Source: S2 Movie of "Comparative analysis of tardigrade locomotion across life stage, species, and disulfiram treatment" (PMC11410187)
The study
The authors film single tardigrades walking freely on agarose under water, and use their own Python scripts to track the body path, time the swing and stance of each of the eight legs, and measure coordination between legs.

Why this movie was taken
It shows example animals for three comparisons, side by side. Left pair: Hypsibius exemplaris adult and juvenile (filmed within 24 hours of hatching). Middle pair: H. exemplaris and a wild-caught Ramazzottius. Right pair: H. exemplaris control (1% DMSO) and an animal kept 24 hours in 1.1 µM disulfiram, a drug that inhibits several metal-containing enzymes. Transmitted light, 10X objective, originally filmed at 33 frames per second; no fluorescent marker, colours are natural. Each panel seems to be cropped and rotated to follow its animal, so black wedges are probably areas outside the original image. The printed clock runs from 0.00 to 8.99, presumably seconds. Black scale bars are probably 100 µm, as in the matching figure.

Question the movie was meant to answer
How do body movement, leg stepping and coordination between legs compare within each pair?

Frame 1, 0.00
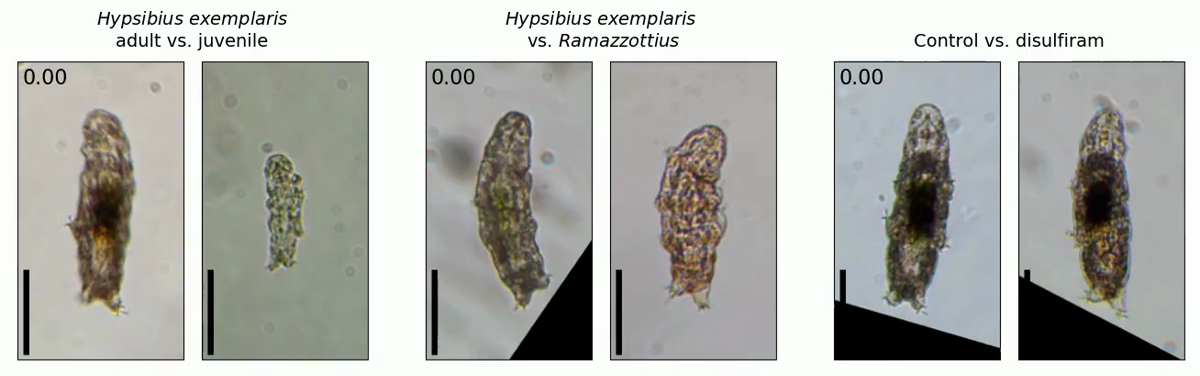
Each tardigrade walks on soft, unjointed legs, with three pairs along the trunk and a fourth at the rear. From other work, muscles anchored to the cuticle pull against a fluid-filled body cavity, while a head brain and four trunk ganglia direct and coordinate the legs. The first three pairs provide most forward stepping, and the rear pair mainly grips and helps with steering or reversing. A step alternates stance, with claws holding the agarose, and swing, when the leg lifts forward. The experiment asks whether this control persists across body size, species and exposure to disulfiram, whose inhibition of metal-containing enzymes could affect nerve, muscle or general metabolism.

All six animals are extended rather than contracted into tuns, with trunk or rear legs projecting, so the disulfiram animal has kept a walking posture. The juvenile already has leg lobes, including one just behind its head, at roughly 140 µm body length against 240 µm for the adult if the bar is 100 µm. The dense mid-body mass in the adult, control and treated animals is probably a food-filled midgut; *Ramazzottius* instead looks mottled throughout, probably from pigment and storage cells. The middle-pair *H. exemplaris* curves its trunk, perhaps turning. One frame cannot reveal speed or leg coordination.

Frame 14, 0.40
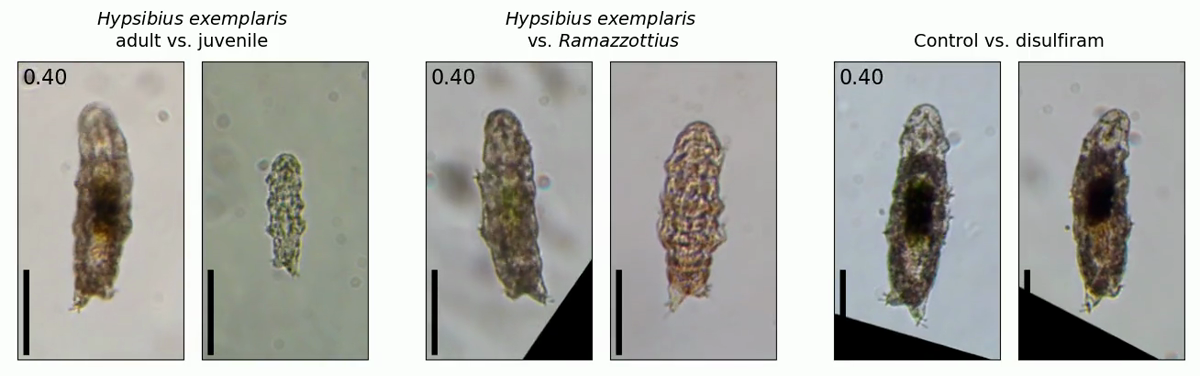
The legs turn muscle shortening into forward travel by holding the agarose in turn, shown most clearly in the control. One second-pair claw and a trunk claw on the other side slip back along the body at the same rate as nearby debris, so both stay planted while the body advances over them. Behind the second-pair leg, the third leg on the same side folds in after about 0.12 s and reaches forward by 0.40, so neighbours are in opposite phases. This fits the rear-to-front stepping wave known in tardigrades, but one step cannot establish it. One rear leg stretches behind its fixed claws, as a soft anchor would.

In the adult, the trailing rear leg switches sides. The disulfiram animal also passes debris and repositions its legs, so the drug has not abolished walking here. *Ramazzottius* straightens its bent front end, and the middle *H. exemplaris* loses some curvature, perhaps through uneven trunk-muscle activity during steering.

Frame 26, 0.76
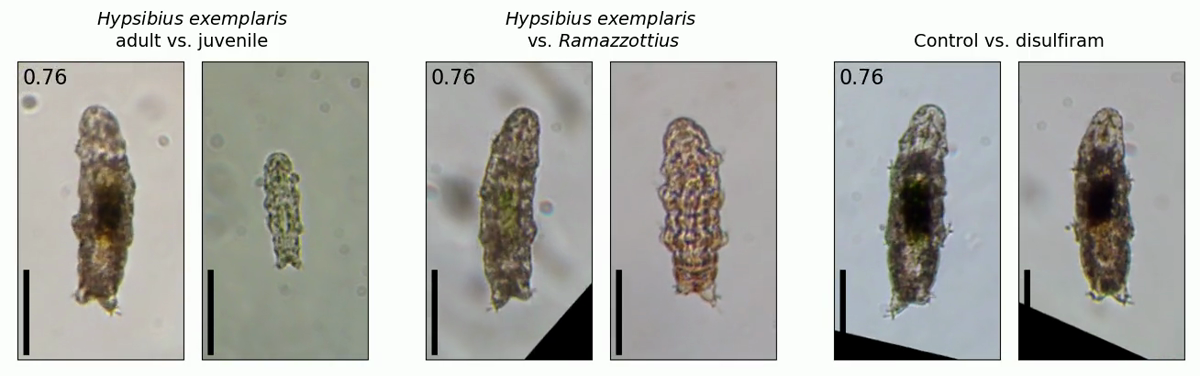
The left and right rear legs now trade the anchoring role, again clearest in the control. The stretched rear leg lets go at about 0.5 and draws in by 0.58, while its partner stays planted and becomes the trailing leg as the body moves on. Elastic recoil of the stretched leg may add to its retractor muscles. The trailing side also switches in the adult, middle *H. exemplaris*, *Ramazzottius* and the disulfiram animal, so alternating the rear pair survives a species difference and the drug in these examples. The juvenile draws its trailing leg in.

On one side of the control, the third leg is planted close behind the second by 0.58, and the second folds away by 0.64. This strengthens the rear-to-front wave. Earlier work on *H. exemplaris* found that a leg becomes more likely to lift once its neighbour touches down (PMC8427173), which fits this order; contact, load or a central rhythm could each produce it.

The middle *H. exemplaris* swings its body from one side of its tracked heading to the other. Its panel rotates about 7° in the same direction, so part of that turn is reframing, but the rest is probably steering.

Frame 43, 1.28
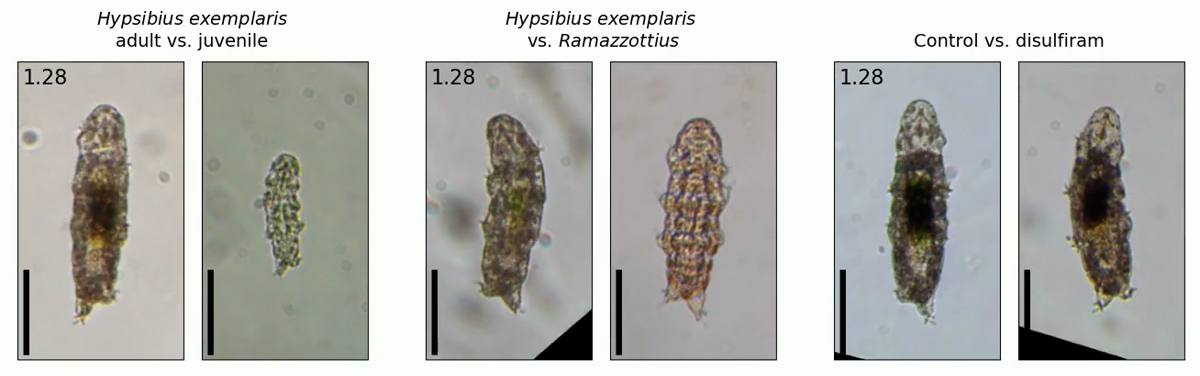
The control's rear legs complete another exchange, and the order shows how the body keeps its hold. The free leg spreads its claws on the agarose by 0.85 while its partner is still stretched behind. The partner draws in between 0.94 and 1.03, and the newly planted leg becomes the trailing anchor. Rear releases therefore come about half a second apart, or roughly one second per full cycle.

On the side followed earlier, the second leg swings for only about 0.2 s and is down again by 0.85, then stays fixed as debris and claw slip back together. The third, planted since about 0.58, folds away only by 1.19. Swing is brief and stance longer, so neighbours overlap in support, probably lowering the risk of slipping.

The adult, middle *H. exemplaris* and disulfiram animal also switch trailing rear legs. The middle animal's trunk reverses its curve, and the treated one bends. Panel rotation cannot create curvature, so trunk muscles probably shorten more on one side, as in steering.

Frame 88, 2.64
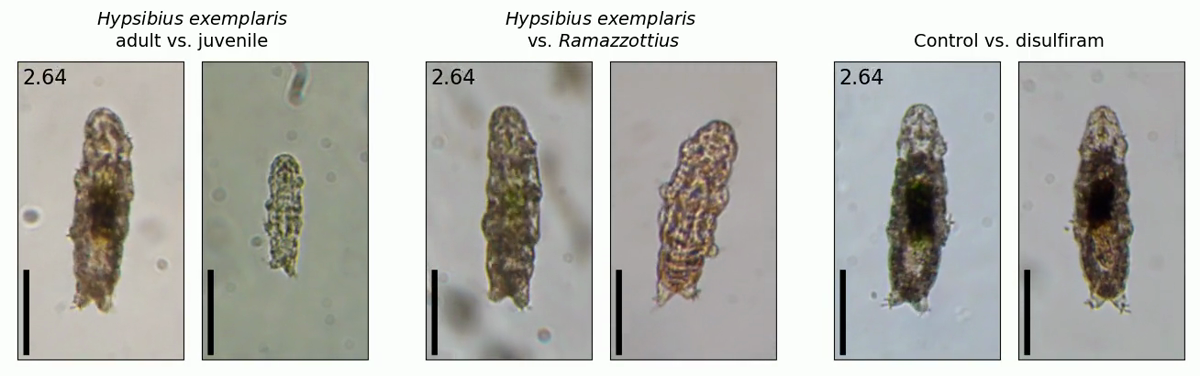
*Ramazzottius* makes the largest trunk movement so far, swinging from one side of its tracked heading at 1.94 to the other by 2.64. At 2.19 the front has already realigned while the rear still lags, so the body bends rather than turning as a rigid rod. This fits steering led from the front, probably through uneven shortening of muscles along the two flanks, with the rear feet as a flexible pivot. Panel rotation may exaggerate the angle. While it turns it makes little headway, roughly 20 µm/s against about 80 µm/s for the middle *H. exemplaris*, so steering may be costing it forward travel; one turn cannot show a species difference.

The middle *H. exemplaris* keeps exchanging its rear anchors while its trunk straightens: the trailing leg switches sides by 1.73, back by 1.94, and again by 2.43. The adult alternates similarly, with a cycle of about 0.8 s, shorter than the control's one second and in keeping with its faster walk. The disulfiram animal also straightens, with both rear feet spread at 2.64, so bending and leg repositioning persist under the drug. The juvenile approaches a curved object ahead, showing continued forward travel.

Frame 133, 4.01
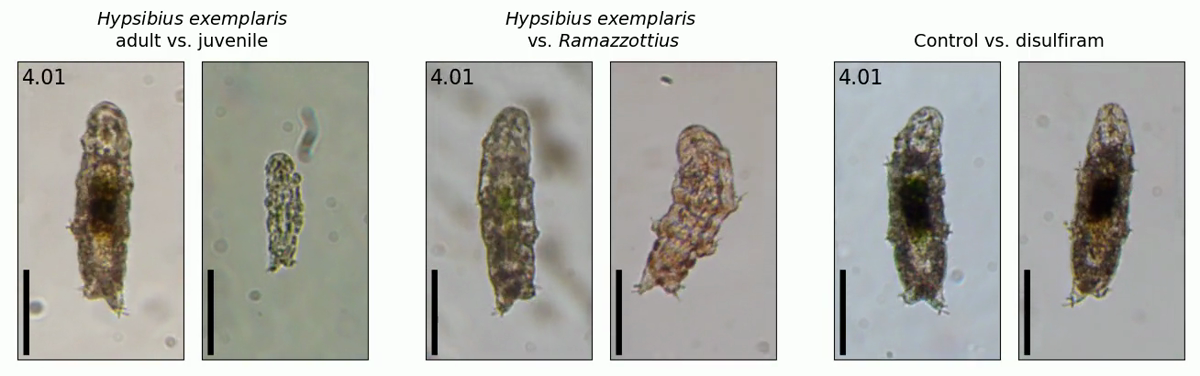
*Ramazzottius* makes a second, sharper turn, now with its trunk clearly bent. Its front swings across to the opposite side of the tracked heading by 3.34. From 3.77 the rear angles away, and by 4.01 the flank is concave on one side and bulges on the other. This probably reflects stronger muscle shortening along the concave flank while spread rear feet hold. Debris sweeping across the path ahead fits turning, although panel rotation contributes. Side claws become visible from 3.56 to 4.01, but focus seems to shift toward the feet, so this need not mean new stepping.

The first pair shows a size effect. Debris passes the adult at roughly 80 µm/s, while the curved object reaches the juvenile's head at about 40 µm/s. Both are near 0.3 body lengths per second, so the hatchling's walking may already be scaled to its smaller body, though one short stretch cannot prove it.

The control and disulfiram animal keep changing their rear-foot stance, again showing that walking persists under the drug.

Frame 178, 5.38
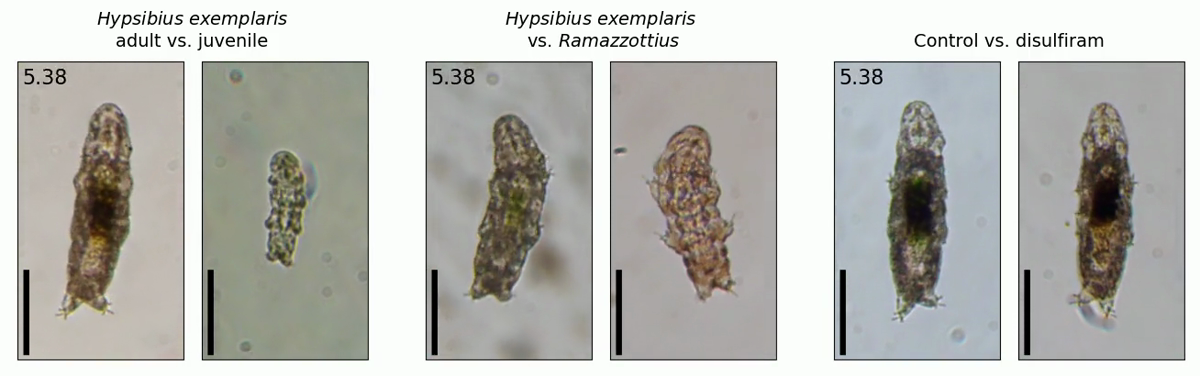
*Ramazzottius* reverses its bend, and this time a foot shows that the animal really turns. The flank that was concave at 4.01 straightens by about 4.7 and bulges by 5.38, so the stronger muscle shortening has probably moved to the other side. On this new outer flank, a claw near the front, probably on the first leg, keeps almost the same distance from a speck between 4.92 and 5.38 as both slip back. The line joining them rotates by about 20°, so the claw is planted while the body pivots past it.

Both *H. exemplaris* adults in the first two pairs also steer front-first. The adult bends its front by 4.47, and pays for its turn in speed: it falls from about 75 µm/s to a near halt between about 5.1 and 5.4, both rear feet planted and spread as its trunk straightens. An untreated animal can therefore interrupt its rear alternation for part of a second while it changes course. The middle animal curves only after 4.92, with front claws spread on its outer side, and loses no speed. Bending is therefore not peculiar to *Ramazzottius*.

The juvenile moves alongside the curved object without stopping. The control and disulfiram animal stay fairly straight and keep repositioning their rear feet.

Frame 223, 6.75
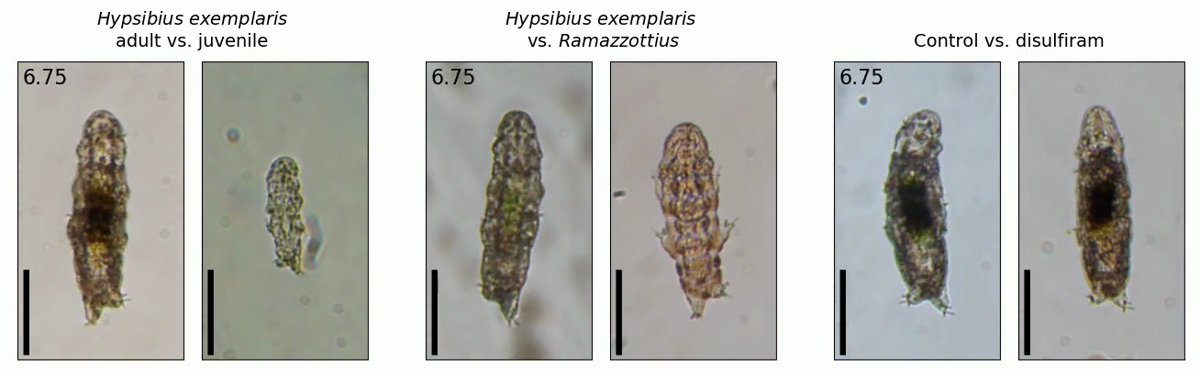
Three animals steer here, and the control now joins them. *Ramazzottius* and the middle *H. exemplaris* straighten, the first by 5.83 and the second more gradually by 6.75, after its bend peaked near 5.59. The control stays nearly straight until 6.50, then within 0.25 s its head swings one way and its opposite flank bulges. So quick a bend fits trunk muscles shortening on the concave side, an ordinary part of untreated walking.

The adult's trailing rear leg switches sides at about 5.6, 5.8, 6.3 and 6.5, a cycle near 0.7 s, as before. Debris passes it at about 70 µm/s and the juvenile at about 50 µm/s, so the hatchling keeps pace for its size, or slightly exceeds it.

Debris passes the control at about 45 µm/s; the curved object leaves the disulfiram animal's rear feet at about 40 µm/s. If that object is not drifting, the treated animal advances about as fast, so no strong slowing shows in this pair.

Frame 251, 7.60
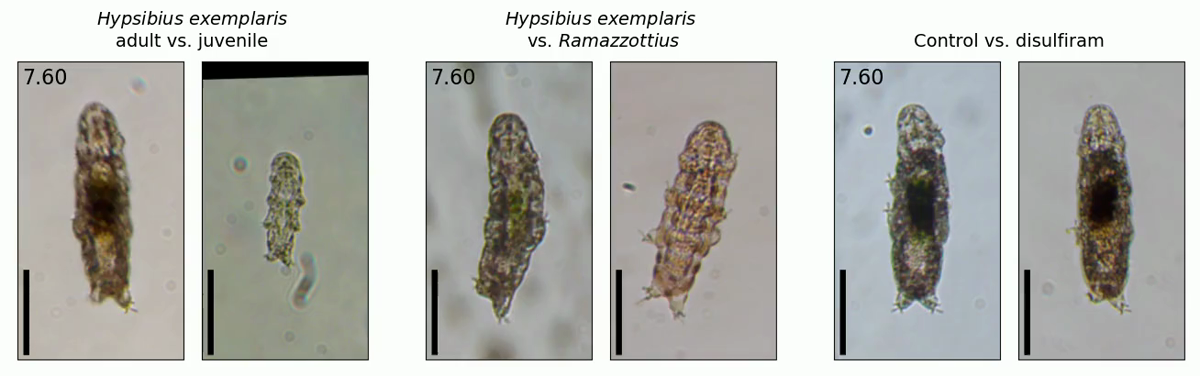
The juvenile shows left-right alternation in its front and rear legs. The first leg on one side protrudes just behind the head at 6.90, and its partner does so by 7.17, about 0.27 s later. Its rear pair keeps the same beat: the trailing foot changes sides at about 6.8, 7.05, 7.3 and 7.6, a full cycle near 0.5 s. The adult's rear legs take about 0.75 s over the same stretch, so the hatchling is stepping somewhat faster with its shorter legs. The circuits that alternate the two sides therefore already work within a day of hatching, though a few exchanges in one animal cannot fix its usual rate. The juvenile's advance past debris stays near 40 µm/s.

The middle *H. exemplaris* makes its sharpest bend yet: its front swings aside from 6.90 to 7.17 while claws spread on the outer flank, then it largely straightens by 7.60. This fits brief, one-sided trunk-muscle shortening. The control's bend relaxes by 7.17, so it too was transient. *Ramazzottius* angles its front aside after 7.02. The disulfiram animal stays straight and still switches its trailing rear leg.

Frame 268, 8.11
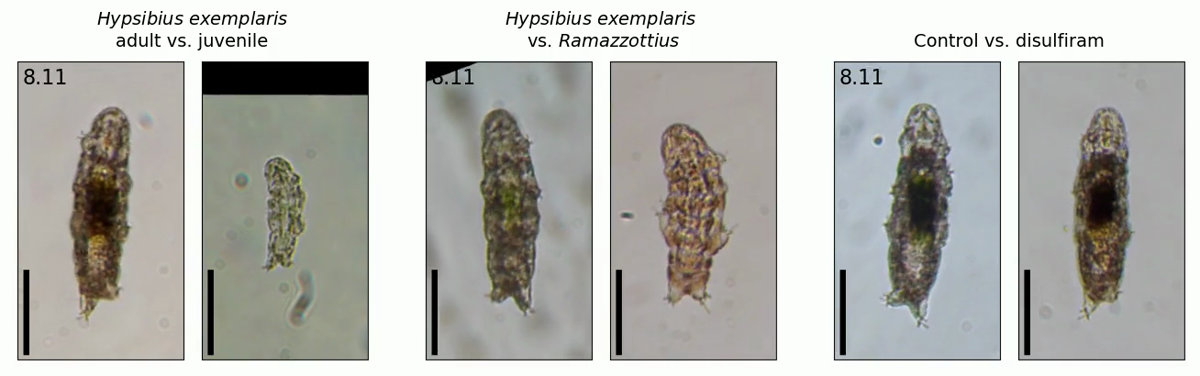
The juvenile now steers in the same way as the larger animals, its clearest bend so far. Its head swings to one side between 7.60 and 7.78, the opposite flank bulges, and from 7.84 the first leg protrudes on that outer flank. Panel rotation cannot make this curve, so muscles along the inner flank have probably shortened, while the outer legs perhaps reach farther around the turn. Debris still passes it at about 35 µm/s, so the hatchling turns without stopping.

*Ramazzottius* makes a similar bend over a longer stretch of trunk. Its front crosses the tracked heading from about 7.78, and by 8.11 the outer flank bulges with claws extended, as in its earlier turns. The middle *H. exemplaris* straightens.

The trailing rear leg changes sides in the adult and the disulfiram animal by about 8.0, and in the middle *H. exemplaris* by 8.11. The control goes from two spread rear feet to one trailing foot, so rear stepping continues in both members of the drug pair.

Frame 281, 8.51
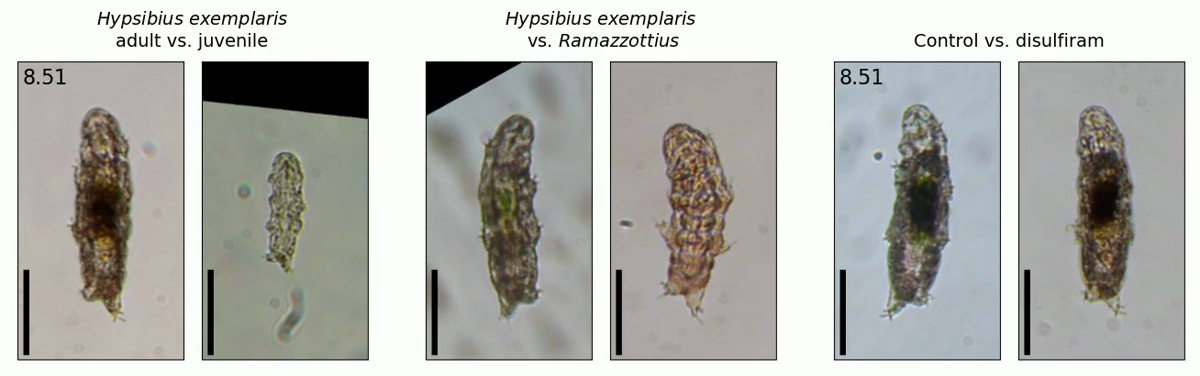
The middle *H. exemplaris* starts a new turn, again led from the front. From a nearly straight posture at 8.11, its head swings to one side by 8.39 while the opposite flank bows out, and the first-leg claws spread near the head on that outer side by 8.51. The panel rotates strongly, but the curvature is real, so trunk muscles along the inner flank have probably shortened. Its trailing rear leg also switches sides, so rear stepping continues during the bend.

*Ramazzottius* holds its bend rather than releasing it, the rear angling further from the front. Its rear feet go from spread to one trailing on the outer side by about 8.39, so the anchor seems to shift mid-turn. The juvenile, by contrast, straightens by about 8.4 while still advancing.

The adult, control and disulfiram animal each switch the trailing rear leg by 8.51. This adds another exchange under the drug, with no visible loss of left-right alternation in this example.

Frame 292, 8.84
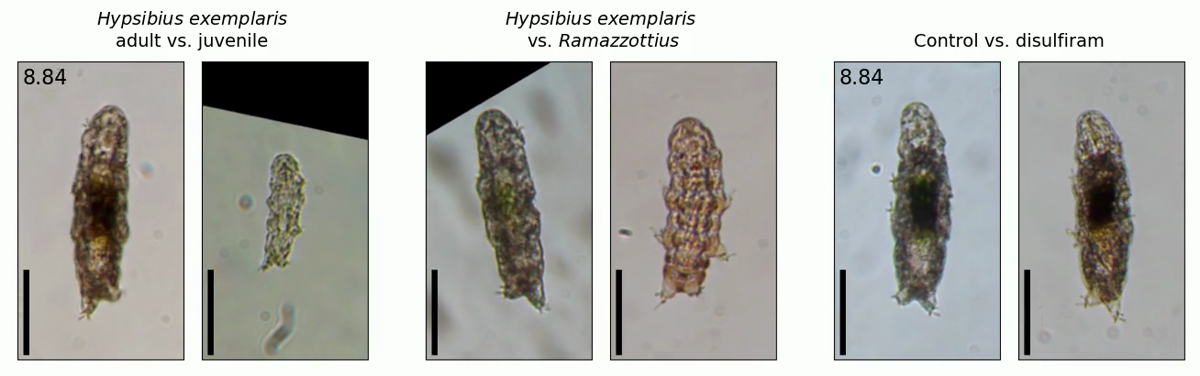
The disulfiram animal stops walking. Its body advances until about 8.5, then debris beside it stays put and its trunk and rear claws hold still, one rear foot trailing and the other spread. The extended posture and firm claw hold fit a rest with muscle tone kept rather than collapse, but the movie cannot say whether the drug, or an ordinary pause before a change of course, caused it.

The middle *H. exemplaris*, by contrast, passes its bend from one side of the trunk to the other in a third of a second. Its head comes upright by about 8.69 and has swung to the opposite side by 8.84, and the first-leg claws now reach out on the new outer flank. Trunk shortening has therefore probably switched sides. On the former outer flank, a leg near mid-body, probably the third, keeps its claws out while slipping back relative to the head, then folds away by 8.78, so stepping appears to continue through the reversal.

*Ramazzottius* keeps its bend until about 8.72, then is nearly straight by 8.84. Both rear feet spread first, and by the end the foot on the opposite side trails, so releasing the bend accompanies an anchor exchange, though which drives which is unclear.

The adult also switches its trailing rear leg, and the control goes from one trailing foot to two spread feet. The juvenile keeps advancing at about 40 µm/s.

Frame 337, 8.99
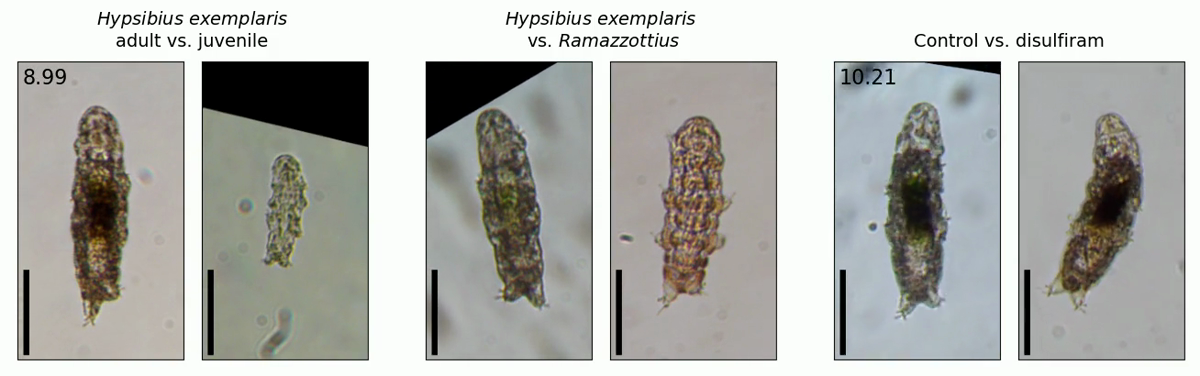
The disulfiram animal stays halted and turns on the spot, so trunk bending and forward stepping can be separated. Its trailing rear foot lets go and replants level with its partner by about 9.2, drawing the rear forward by roughly 20 µm and shortening the body while the front stays in place. With both rear feet then planted, its head angles aside from about 9.3 and is well over by 9.54, the opposite flank bows out, and the first leg on that outer flank reaches out. Debris barely moves until about 9.8, so the front swings over a fixed rear, probably through muscle shortening along the inner flank. The later swing of the rear away from the head line is almost all reframing, because the debris rotates with it. The halt has now lasted well over a second. The untreated adult also paused during a turn, though for only a few tenths of a second, so this longer stop cannot be blamed on the drug from one animal; it does show that one-sided trunk shortening still works under it.

The control keeps walking nearly straight, alternates spread and trailing rear feet, and passes debris at about 50 µm/s, close to its earlier pace.

The first two pairs freeze together at 8.99, so their stillness means ended clips, not animals that stopped walking.

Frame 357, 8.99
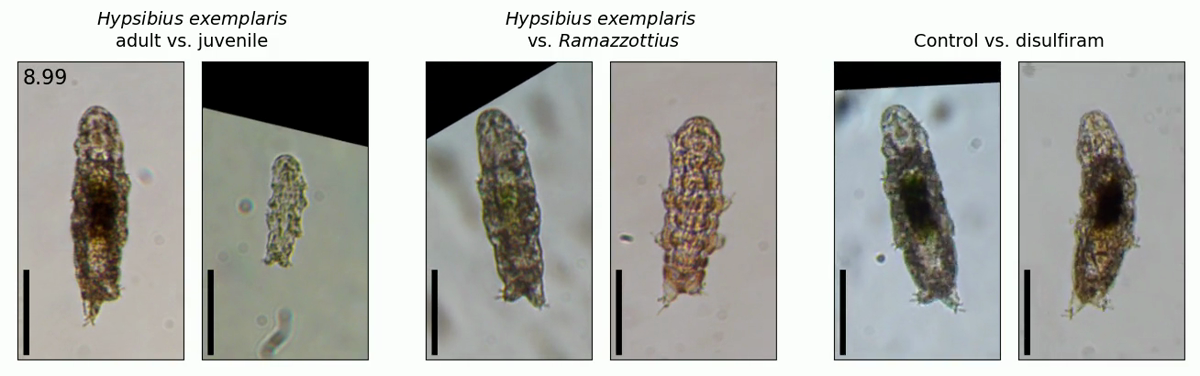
The control completes a clean example of neighbouring legs sharing support. On one side, the claws of what is probably the second leg slip back until about 10.4, fold away by 10.5 and reach out farther forward by about 10.7, while the leg behind stays out. On the other flank, a leg near mid-body, probably the third, also drifts back before folding at about 10.7. This again fits a brief swing staggered against longer stance. The rear pair goes from one trailing foot to two spread feet. The control's apparent turn is mostly reframing, because the surroundings rotate almost as far as its body, so no strong steering need be inferred.

The disulfiram animal begins to step again. One of its two planted rear feet draws in at about 10.5, leaving the other trailing, and the body creeps forward at roughly 25 µm/s, about half its pace before the halt. Much of the rear's return toward the head line is reframing, but the trunk does lose a little of its curve, so the shortened flank muscles have probably begun to relax. Walking can therefore restart after a long stop under the drug.

